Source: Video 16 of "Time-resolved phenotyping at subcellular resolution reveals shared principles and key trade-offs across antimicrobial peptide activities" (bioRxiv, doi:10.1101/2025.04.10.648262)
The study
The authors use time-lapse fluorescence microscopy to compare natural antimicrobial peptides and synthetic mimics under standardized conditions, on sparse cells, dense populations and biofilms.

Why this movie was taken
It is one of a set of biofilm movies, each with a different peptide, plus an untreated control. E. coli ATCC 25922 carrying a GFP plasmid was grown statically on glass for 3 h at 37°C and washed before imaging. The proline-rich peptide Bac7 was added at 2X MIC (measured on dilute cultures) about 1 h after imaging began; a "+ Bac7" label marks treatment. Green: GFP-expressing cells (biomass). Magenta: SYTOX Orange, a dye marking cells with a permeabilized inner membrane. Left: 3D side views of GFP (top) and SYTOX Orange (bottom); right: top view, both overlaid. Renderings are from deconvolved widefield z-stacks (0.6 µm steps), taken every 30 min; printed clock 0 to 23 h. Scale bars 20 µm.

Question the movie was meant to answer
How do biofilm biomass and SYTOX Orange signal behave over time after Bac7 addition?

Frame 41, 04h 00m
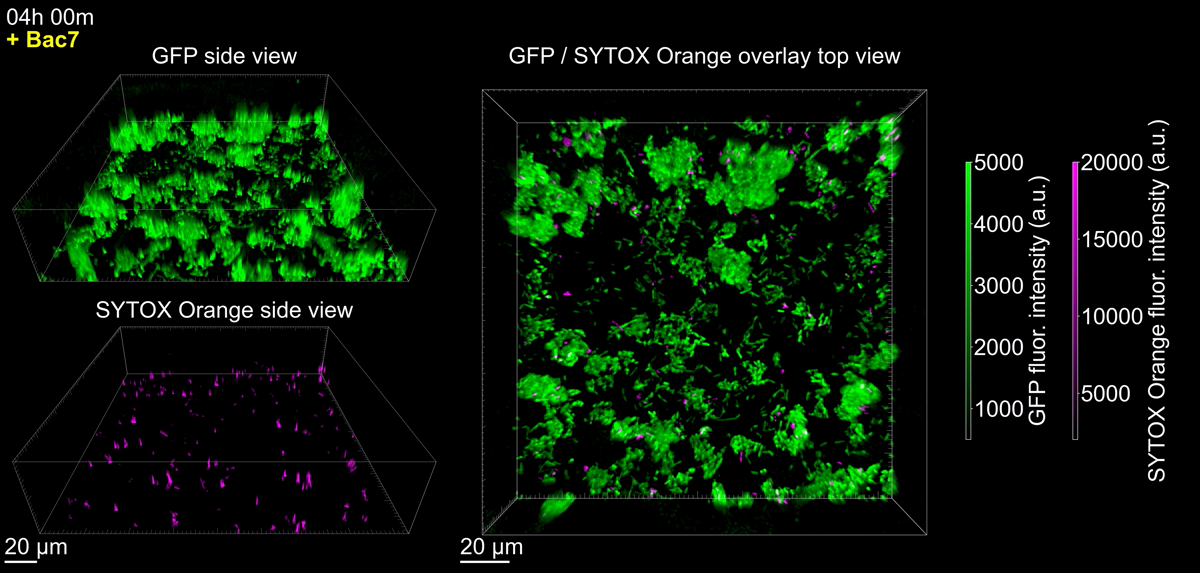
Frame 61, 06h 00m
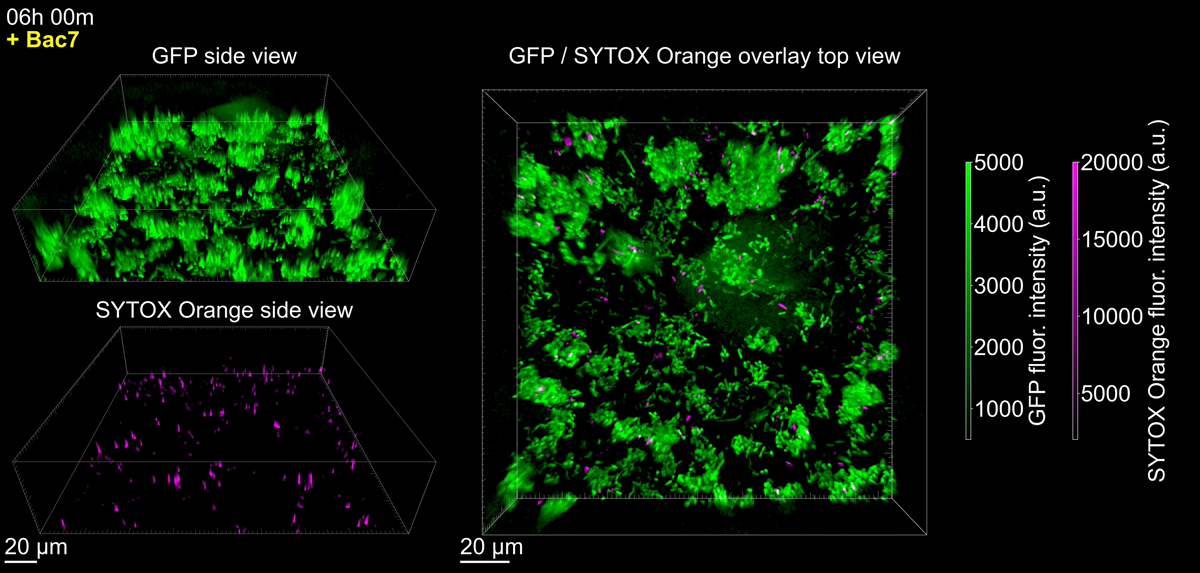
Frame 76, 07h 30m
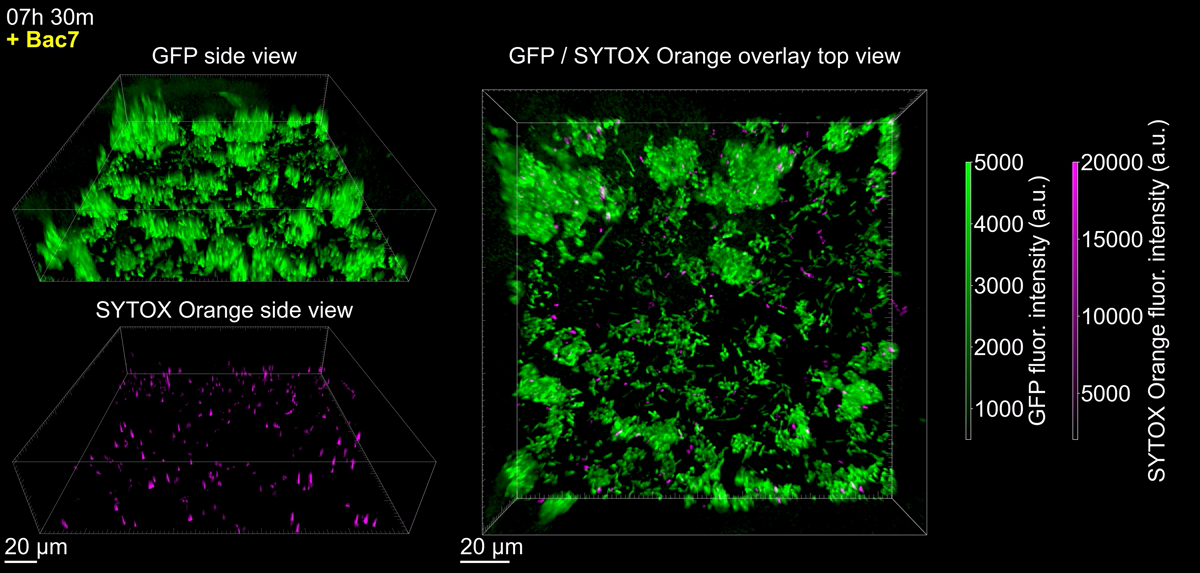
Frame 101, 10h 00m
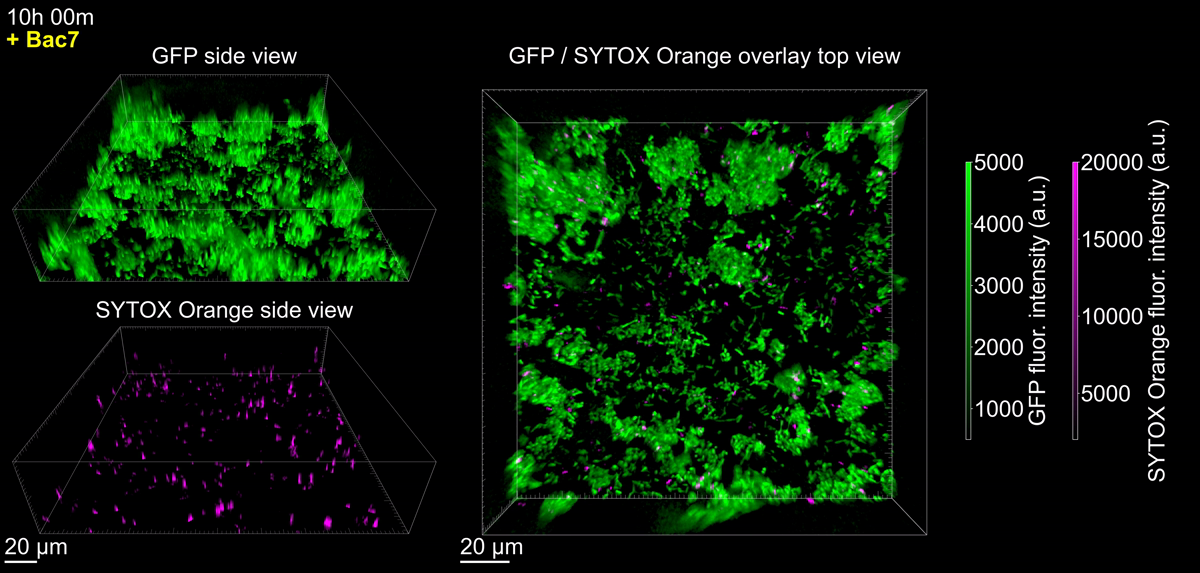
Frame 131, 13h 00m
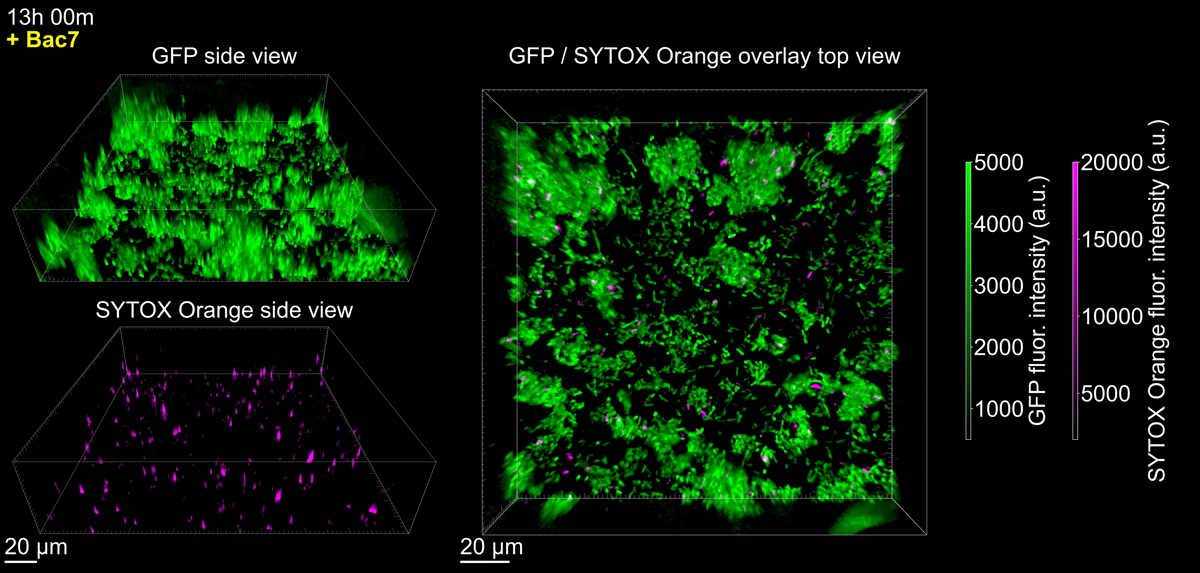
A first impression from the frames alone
Permeabilization comes in two waves separated by a plateau of about ten hours. Frames: SYTOX Orange spots stay near 30 until about 2 h, climb to about 150-180 by 5 h, stay roughly level to 15 h, then climb to about 460 at 23 h and are still rising (approximate counts from the notes). Knowledge: a translation inhibitor alone need not open the inner membrane. Inference: two causes with different delays may be at work, for example an early susceptible subpopulation or arriving dead cells, then exhaustion of energy or envelope upkeep in arrested cells. A constant per-cell failure hazard would not by itself give a rise, a plateau and a second rise. The background does not predict this shape.

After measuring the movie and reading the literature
Bac7 biofilm leakage: early burst, lull, late rise
In one movie of a bacterial biofilm held in check by the peptide Bac7, stained leaky cells appear in an early burst, then less often, then increasingly often from about 13 hours; the flat count in between is turnover of stained spots rather than a pause, and the cause of the late rise is untested.

What could not be tested comes first. One rendered movie cannot show why cells become leaky, and no movie arrests the biofilm without a peptide. The cause of either wave is therefore open, and resident cells could be told from arriving ones only in sparse areas, and imperfectly there.

The count curve is right. Top-view stained spots go from about 30 at 2 h to 169 at 5 h, stay near 150-170 to 15 h, and reach 426 at 23 h. The side view agrees.

The plateau is not a pause. Spots appear and vanish at matching rates through it, and example strips show rods turning magenta and later fading or leaving. Lasting new spots on stable green sites appear at 18.8/h early, 6.8/h at 10-12.5 h and 29.5/h at 20-22 h (305 of 438 strict births). A dip test that scans all windows gives p=0.001. So an early burst, a lull and a late rise are real in this field, though the climb starts near 13 h, not 15 h.

How many of these are residents turning leaky? In clumps the test is empty: 197 of 208 births pass, but so do 93% of random sites. In sparse areas 108 of 230 pass, against 25% at random, so many births there are arrivals or moving cells. The sparse passing births still dip and rise (13, 6, 3, 5, 8, 19, 26, 26).

Other peptides narrow the claim. PR-39 passes the dip test (p=0.003), but in clumps and with half its stain-free area gone; its sparse births are steady. Tur1A fails (p=0.81). The detector finds nothing in untreated biofilm and a strong early wave in a class I movie, but untreated biofilm overgrows and cannot control for starvation or light.

The early wave is known: in sparse culture 26 of 176 Bac7 cells lose inner-membrane integrity, from about 110 min. The late rise lies beyond that assay, but Fig S9D plots it: total signal level from 4 to 16 h and higher at 20 h. The passages read and the Video 16 legend do not remark on it. Nearest outside paper: late killing by Bac7 in Klebsiella, without this time course.

What is left as new is modest: the plateau is turnover and the appearance rate dips then rises. Two separate causes remain an inference; one population with changing risk, arrivals, starvation or light would also serve. Fresh medium at 10 h, an arrest-only drug with SYTOX, and sparse imaging would decide.

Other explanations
1. One constant hazard with fading stain: constant appearance rate rejected, but fading explains why the visible count is flat. About 0.1.
2. Arriving or moving dead cells: NOT minor. 122 of 230 sparse births are off stable GFP sites and clumps cannot be judged. They may carry part of both waves; they do not remove the U shape among passing sparse births, though chance passes are 25%. About 0.25 as main cause.
3. One heterogeneous population with risk changing with time: fits the same data as two causes. About 0.3.
4. Display (gamma 2, threshold): Fig S9D uses voxel sums. The U shape holds at three thresholds but weakens at the highest (p=0.018, and the last epoch there does not rise further). About 0.05.
5. Longer stain retention: 6 h survival goes 0.29, 0.49, 0.72, adding to the late count, but appearance also rises.
6. Light or dye toxicity: not excluded; no arrested, peptide-free control exists.
7. Extracellular DNA: the example spots are mostly rod-shaped; not tested systematically.

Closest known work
Nearest: the source preprint (PMC13420454; opened by DOI). Same movie, Fig S9D plots the coarse shape and Fig 1E the early phase. Left as new: the plateau is turnover, and the appearance rate of new spots dips and rises.
PMC12677791 (opened, passages): Bac7(1-35) on Klebsiella; mostly static, with a shift to killing after 24 h at higher doses in one isolate. Shared: late lethality of an arresting peptide. Differs: organism, no long single-cell dye course in those passages.
PMC7582929 (opened, passages): Tur1A and Bac7(1-35) barely permeabilize E. coli in short assays; does not reach late times.
PMC5007472 (opened, passages): uneven single-cell dye entry under antibiotics including chloramphenicol, in Corynebacterium; no two phases described there.
PMC6482146 and PMC11774018: abstracts only; dye staining of live adherent cells, and slower LL37 action on non-growing E. coli.
No hit in ten searches described this time course for a proline-rich peptide in a biofilm.

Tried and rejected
Naive births and losses: too jittery to stand alone. Brightness drift: intensity distributions largely overlap from 3 to 23 h and median brightness after birth stays 115-138. Splices and drift: excluded. Windows chosen by eye: replaced by a scanning dip test. My earlier reading that arrivals are minor, based on 56 of 438 births at empty sites, was dropped after the random-site test. Late rise as a feature of all class II peptides: rejected by Tur1A. The strict rule cannot score the first 1.5 h or last 1 h. A true per-cell hazard was not obtained, because cells cannot be counted in a projection; GFP peaks (809-938) change too little to make the U shape.

